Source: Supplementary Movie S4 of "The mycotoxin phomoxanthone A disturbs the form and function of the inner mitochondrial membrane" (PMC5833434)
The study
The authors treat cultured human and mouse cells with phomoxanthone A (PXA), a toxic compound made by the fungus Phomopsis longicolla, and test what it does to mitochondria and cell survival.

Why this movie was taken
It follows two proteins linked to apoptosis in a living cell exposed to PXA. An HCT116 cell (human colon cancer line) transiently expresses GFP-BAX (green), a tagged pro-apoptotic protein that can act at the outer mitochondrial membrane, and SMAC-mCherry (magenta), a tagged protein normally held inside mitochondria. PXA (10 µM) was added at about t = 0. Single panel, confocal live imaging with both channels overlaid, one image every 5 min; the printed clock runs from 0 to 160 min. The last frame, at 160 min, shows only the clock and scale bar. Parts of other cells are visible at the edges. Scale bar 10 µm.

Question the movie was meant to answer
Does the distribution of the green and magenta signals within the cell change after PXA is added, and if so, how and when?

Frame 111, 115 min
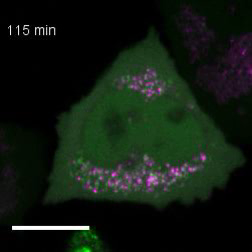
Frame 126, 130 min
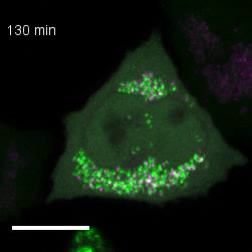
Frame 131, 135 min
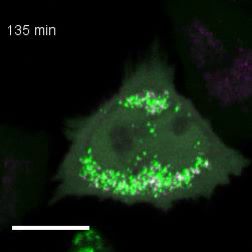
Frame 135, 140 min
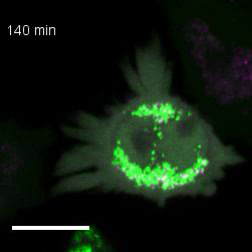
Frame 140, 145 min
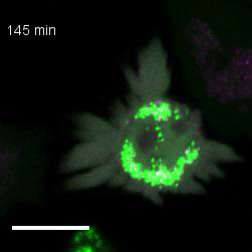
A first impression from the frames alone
SMAC release and later contraction share the same left-to-right order. Seen: when the switch trips (115-120 min), the left ends of both the upper and lower mitochondrial clusters are the most SMAC-depleted, while the right end of the lower band stays SMAC-rich. About 20 min later the upper and left margins pull in first (135-140 min). The right margin sinks in only at 145 min. Two separate clusters sharing one polarity argues against purely random mitochondrion-to-mitochondrion variation. Inference: a spatial cue, such as a travelling permeabilisation or caspase wave, a gradient of BAX activators or a difference in mitochondrial state, could set both the release order and the order of mechanical collapse. Known: waves of outer-membrane permeabilisation have been described in other cells. A link between such a wave and contraction polarity is not part of the background. With one cell, coincidence or uneven adhesion is a strong alternative.

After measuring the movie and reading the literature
Emptiest mitochondria loosely match where collapse starts
In the one poisoned cell that could be followed, mitochondria at the top and far left kept the least of a death protein and those sides later pulled in first, but the match is borderline, and one cell filmed every 5 minutes cannot show that the two are linked.

First, the limits. The claim needs repeat cells, faster imaging, 3D focus and a caspase reporter; none is available here. Everything below is one cell, 1 of 1, imaged every 5 min, and the comparison was chosen after someone saw the pattern.

The claim as written was that both mitochondrial clusters lose SMAC from the left and that the cell then contracts from the left. The first part holds only for the far-left end of the lower band, which at 125 min keeps 0.24 of its SMAC against 0.43-0.51 elsewhere. Without that end the spot trend is weak or absent. The upper cluster has no repeatable polarity. "Two clusters, one polarity" is not confirmed. Nor is it an order: all sectors fall within one interval, BAX has no left lead, and the difference persists as a level.

The contraction sequence is real: the top and upper left move in by 135 min, lower left by 140, lower right by 145. The right edge moved outward meanwhile, so part of this is a shift of the cell.

A direct test went partly against my earlier reading. The upper cluster, which sits under the first edge to retract, is also more depleted than the lower band, 0.43 against 0.55 at 115 min, although a fixed mask shows little gap. Across 12 sectors, less residual SMAC goes with earlier retraction: rho -0.82, -0.73 or -0.62 depending on the reference, p 0.035, 0.09 and 0.15. Slow intensity changes before release do not show this; the 110/105 ratio leans the same way without significance. The alignment weakens when translation is removed (p 0.26), when SMAC is divided by BAX (p 0.45), or, by 140 min in the lower band, without the far-left sector (p 0.40). Two smooth patterns around one cell often align by chance.

A causal chain through released SMAC is unlikely: it is even across left, right and top cytosol by 115 min, some 20 min before contraction. In HeLa cells diffusion evens out caspase activity despite permeabilisation waves (PMC2831829). A wave under 5 min would be invisible here.

So the seen part is uneven residual SMAC and an ordered contraction that loosely match along an upper-left to lower-right axis. The cause is untested; adhesion, geometry and focus are all open. The paper shows the cell (Fig. 7a) and plots whole-frame SD for four cells (Fig. S5) without spatial analysis. No other movie can test it. I would follow it only where many cells are already recorded.

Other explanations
1. A lasting spatial cue (mitochondrial state, local BAX activators or caspase) sets both patterns, about 8%. For: the alignment above. Against: one cell, p 0.035-0.15; released SMAC already even; diffusion evens out caspase activity in HeLa (PMC2831829).

2. Travelling permeabilisation wave from left/top, unrelated to contraction, about 12%. For: far-left and top depletion; known waves. Against: no BAX lead, no polarity within the upper cluster; unresolvable at 5 min.

3. Optical: focus, height or thickness lowers the signal at the edges and top, about 15%. For: a brightness and sharpness jump between 100 and 105 min; dividing SMAC by BAX weakens the alignment to rho -0.55, p 0.45, though BAX uptake also varies. Against: far-left mitochondria are bright in green (P85 77 against 61 at right tip), and the far-left depletion is in Fig. 7a's separate SMAC panel.

4. Pre-existing mitochondrial difference behind the residual SMAC, compatible with any of the above. For: the 110/105 ratio already trends the same way (rho -0.71, p 0.29); far-left fixed-mask loss of 0.78 in 100-105 and 105-110. Against: 75-100 min changes do not.

5. Compression/chroma artefact creating the far-left patch, under 5%: blocky red, but the patch is in the figure too.

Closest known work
PMC2831829 (Huber et al. 2010), opened in passages. Same: spatial order of permeabilisation in single human cancer cells and whether it carries into execution. It cites waves of cytochrome c release, models a 0.1 µm/s wave crossing 30 µm in 5 min, and finds by modelling and FRET imaging in HeLa cells that the caspase response is even. Differs: HeLa, other inducers, rapid sampling; the passages I read do not map contraction by edge. Left as new: only the residual-SMAC against retraction comparison, in one cell and borderline.

PMC8087448, abstract opening in search only: caspase cleavage of ROCK1 is needed for forceful apoptotic contraction. PMC11237086, abstract opening only: apoptotic trigger waves in frog egg extract. Original wave papers were not returned by the searches.

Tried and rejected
My earlier reading, that collapse starts away from the depleted sites, was wrong: the upper cluster is also depleted and lies under the first retracting edge. Threshold masks on raw means and hand-placed cytosol boxes were replaced. Fixed 110-min mask is drift-sensitive and gives weaker alignment (12-step rotation p 0.08-0.42 by 135). Pre-release pairs gave upper-cluster right/left ratios of 0.82-1.89 with no release, so single-interval changes there are noise. Figure panels were not measured; their pixels were unavailable to scripts.

